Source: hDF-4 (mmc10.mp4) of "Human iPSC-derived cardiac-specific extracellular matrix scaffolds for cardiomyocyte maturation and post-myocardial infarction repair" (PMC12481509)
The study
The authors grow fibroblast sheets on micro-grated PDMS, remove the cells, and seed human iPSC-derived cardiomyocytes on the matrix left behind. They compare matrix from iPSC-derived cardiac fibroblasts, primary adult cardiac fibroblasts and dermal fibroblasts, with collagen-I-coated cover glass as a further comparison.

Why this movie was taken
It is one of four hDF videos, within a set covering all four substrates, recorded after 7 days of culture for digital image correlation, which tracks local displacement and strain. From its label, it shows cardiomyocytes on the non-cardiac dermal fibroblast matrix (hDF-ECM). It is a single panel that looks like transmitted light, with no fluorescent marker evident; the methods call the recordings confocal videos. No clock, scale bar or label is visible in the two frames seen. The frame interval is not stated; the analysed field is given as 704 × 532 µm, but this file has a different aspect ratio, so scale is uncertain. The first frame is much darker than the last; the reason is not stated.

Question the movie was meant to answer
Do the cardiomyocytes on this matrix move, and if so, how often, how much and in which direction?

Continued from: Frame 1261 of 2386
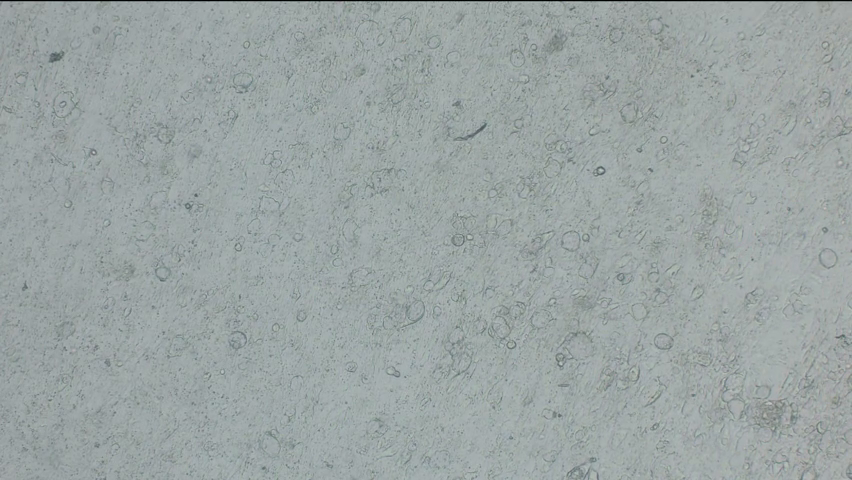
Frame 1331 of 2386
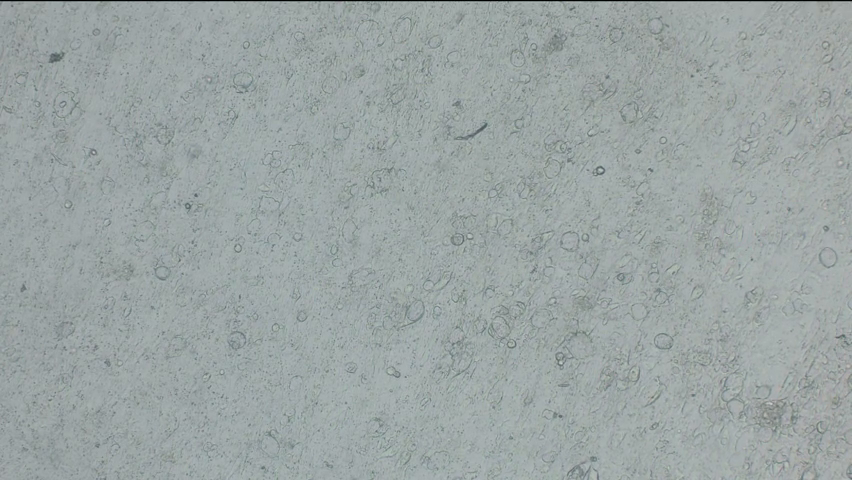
The cardiomyocyte layer completes the beat that began near frame 1261, is back near rest by about frame 1285, and contracts again near frame 1316. Frame 1331 falls late in this second contraction. This close look shows one whole cycle: displacement appears within about four frames, stays high for roughly ten to fifteen, falls over the next several frames and is followed by a rest of about thirty.

The barely visible change in the position of the rounded cells is this beat. The dark cell with its small attached neighbour repeats nearly the same displacement in both contractions and returns to its resting place between them. A rise much faster than the fall is usual for cardiac muscle, where calcium release is regenerative but its removal depends on pumps and exchangers. The displacement is small probably because the cells pull against firmly attached matrix and against one another.

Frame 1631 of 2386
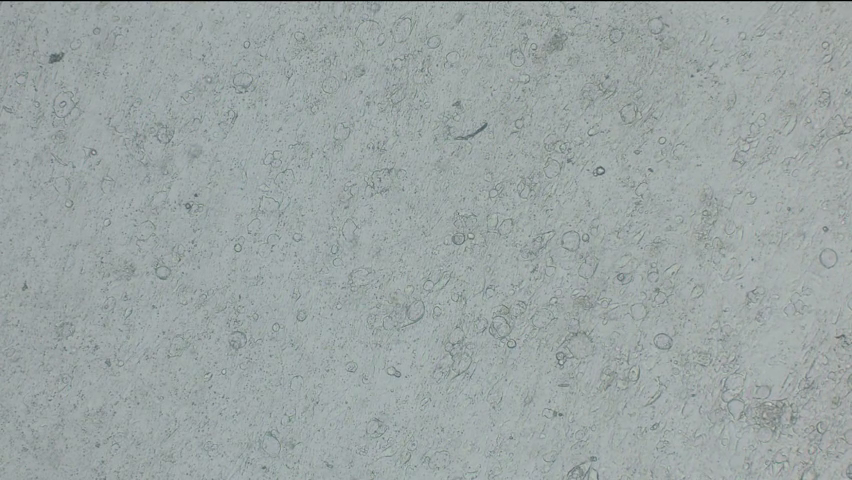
The cardiomyocyte layer contracts five more times, beginning near frames 1368, 1424, 1481, 1533 and 1585, after relaxing from the previous beat. Frame 1631 lies in a rest. The intervals, about 52 to 57 frames, and the size of the displacement are unchanged, so two-thirds of the way through the layer shows no visible fatigue or rundown.

The scalloped body moves about twice as far as the small pair beside it, so strain changes over less than a cell's width or two. Weakly contractile or poorly attached cells beside stronger ones could produce this, and so could sparse, poorly aligned myofibrils whose forces partly cancel, as is common in iPSC-derived cardiomyocytes. The displacement of a few percent of a cell's width is what image correlation is suited to detect. The dermal matrix evidently permits regular beating here; whether it alters strength or rate needs the other substrates.

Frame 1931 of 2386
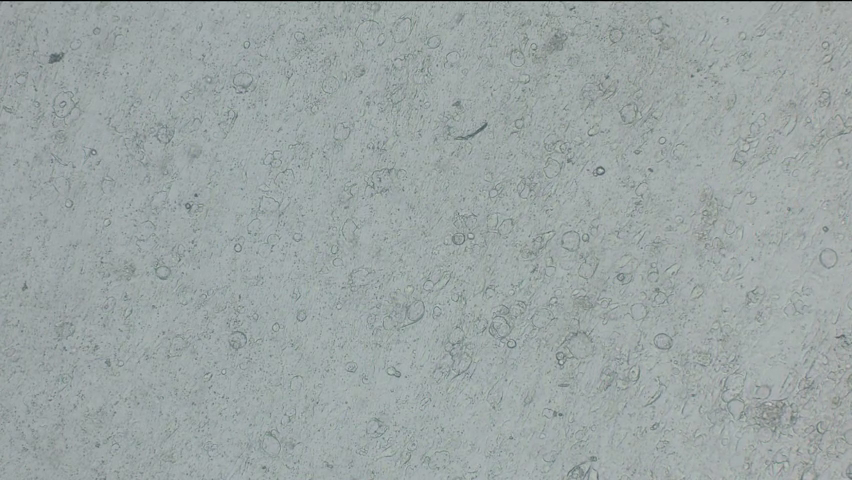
The cardiomyocyte layer contracts six times, beginning near frames 1642, 1694, 1751, 1795, 1847 and 1903, and is at rest at frame 1931. One interval stands out: the beat near 1795 comes only about 44 frames after the one before it, instead of the usual 52 to 57. An early firing of the pacemaking cells could explain it, although a few frames lost in recording would look the same. The beat itself reaches the usual displacement, and the usual spacing resumes afterwards.

Bodies in the sparser part, including the body enclosing a smaller oval and the smooth ring-like body, move with those in the denser part, so both regions belong to one mechanically active layer. A small angular outline with a dark centre returns to the same corners after each beat. If it is a spread cell, focal adhesions may anchor it there. Fine oblique streaks run through both regions, but their persistence adds nothing new about alignment.

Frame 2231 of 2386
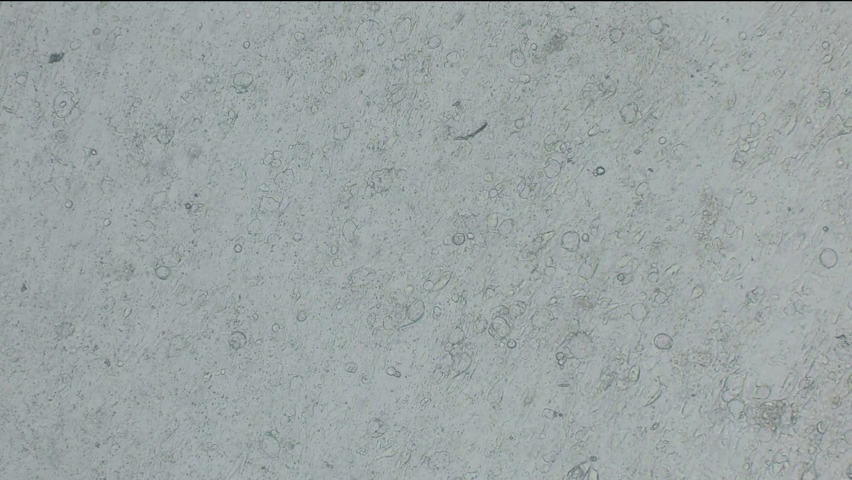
The cardiomyocyte layer contracts six times, beginning near frames 1954, 2011, 2059, 2112, 2167 and 2219, and frame 2231 catches the last of these still near full pull. The intervals are about 48 to 57 frames, slightly more variable than before, with displacement still within about a tenth of its usual size.

The large rounded cell and its small neighbour, the scalloped body and the granular cluster return to the same places between beats, without clear blebbing, swelling or collapse. At least some of the cells are therefore alive, excitable and able to produce force late in the recording, with no visible injury. This does not apply to every rounded body, since dead cells or vesicles on top of the layer would be carried along. Stable amplitude after about forty beats suggests that energy supply and calcium cycling keep up with the spontaneous rate, though neither is measured.

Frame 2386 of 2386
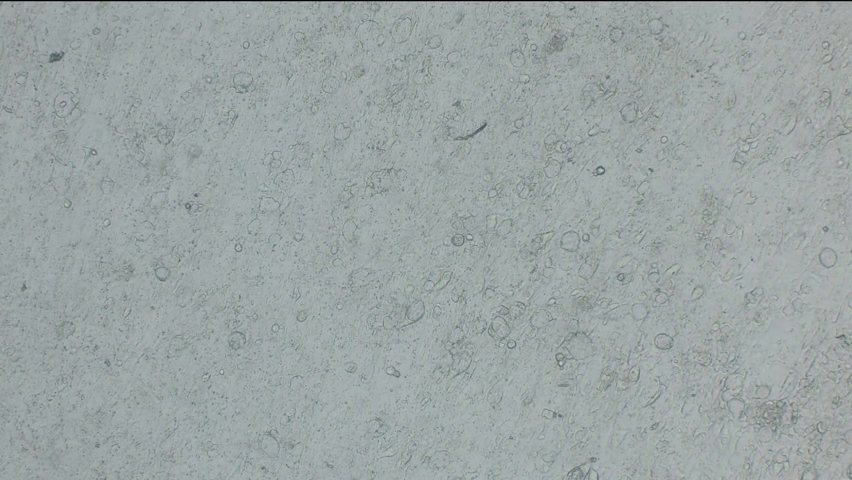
The cardiomyocyte layer ends the recording in mid-beat. After relaxing from the previous contraction it contracts near frames 2275 and 2326, and a third contraction that begins near 2379 is at full pull in the last frames. The slight final displacement of some rounded bodies is this contraction, shared with larger bodies such as the dark cell with its small attached neighbour.

About 45 contractions have now occurred, one every 54 frames or so, with nearly constant size. Between them the bodies return to within a fraction of the beat displacement, so repeated pulling has not made the layer creep, detach or compact. The cells on this dermal matrix are therefore rhythmically active and coupled closely enough to beat in step. Their shortening is small and runs in mixed directions, probably because they pull on firm attachments and on each other. Only the other substrates can show what the dermal matrix itself contributes.

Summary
Human iPSC-derived cardiomyocytes, seven days in culture on dermal fibroblast matrix, beat rhythmically throughout this recording. In other work such beats arise by spontaneous depolarisation, calcium entry and release, and myosin pulling on actin, with gap junctions spreading the excitation and adhesions carrying the force. None of these steps is labelled here; only displacement reports them.

The layer is at rest at frame 1, and its first contraction begins near frame 19. About 45 contractions follow to frame 2386, where the last is still in progress. They are spaced about 47 to 49 frames apart at first and then mostly 52 to 57, with one short interval of about 44 near frame 1795. Each rises within about four frames, is above half its height for about 15, and relaxes more slowly, with nearly constant size from first to last. Bodies return to almost the same places between beats, so there is no migration, detachment or sustained contracture large enough to see. The brightening over frames 1 to about 56 is neither growth nor contraction.

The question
The cardiomyocytes do move. They beat once every 54 frames or so; the frame interval is unknown, so this cannot be given per minute. The pull is small: if the image spans about 704 µm, the typical displacement at peak is about 0.3 µm and the largest about 1.3 µm, only a few percent of a cell's width. Sparse and dense parts beat in step to within a few frames. Displacement shows a moderate preference for one oblique axis, but local shortening runs in nearly all directions.

Dermal matrix therefore permits regular, coupled beating. Examples from the same set on dermal matrix, the two cardiac matrices and collagen also beat, so beating itself is not specific to this matrix. One field cannot show whether it changes rate or strength.

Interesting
Some patches shorten by up to about 4% during a beat while others stretch by as much, with little net change across the field. Weak or non-contractile cells may be lengthened passively by stronger neighbours. The pattern is clear, its cause a guess. Troponin T staining and calcium imaging of the same field would show whether stretched patches lack myocytes or fail to release calcium.

Several bodies are drawn first in one direction, which swings round during the contraction, and return by another path. Neighbours may therefore reach peak force at different times even though they start almost together; other iPSC-derived sheets contract from several sites although excitation spreads from one (PMC7511828). I am fairly confident of the path, less so of the cause. Fast voltage and calcium imaging with displacement tracking would test it.

Fine streaks lean obliquely in both dense and sparse parts, some 20 to 30 degrees from the preferred displacement axis. The matrix may guide the pull only weakly. My confidence is low, since neither fibres nor sarcomeres are resolved. Fibronectin and α-actinin staining against the grating direction, with non-grated matrix as a control, would tell.

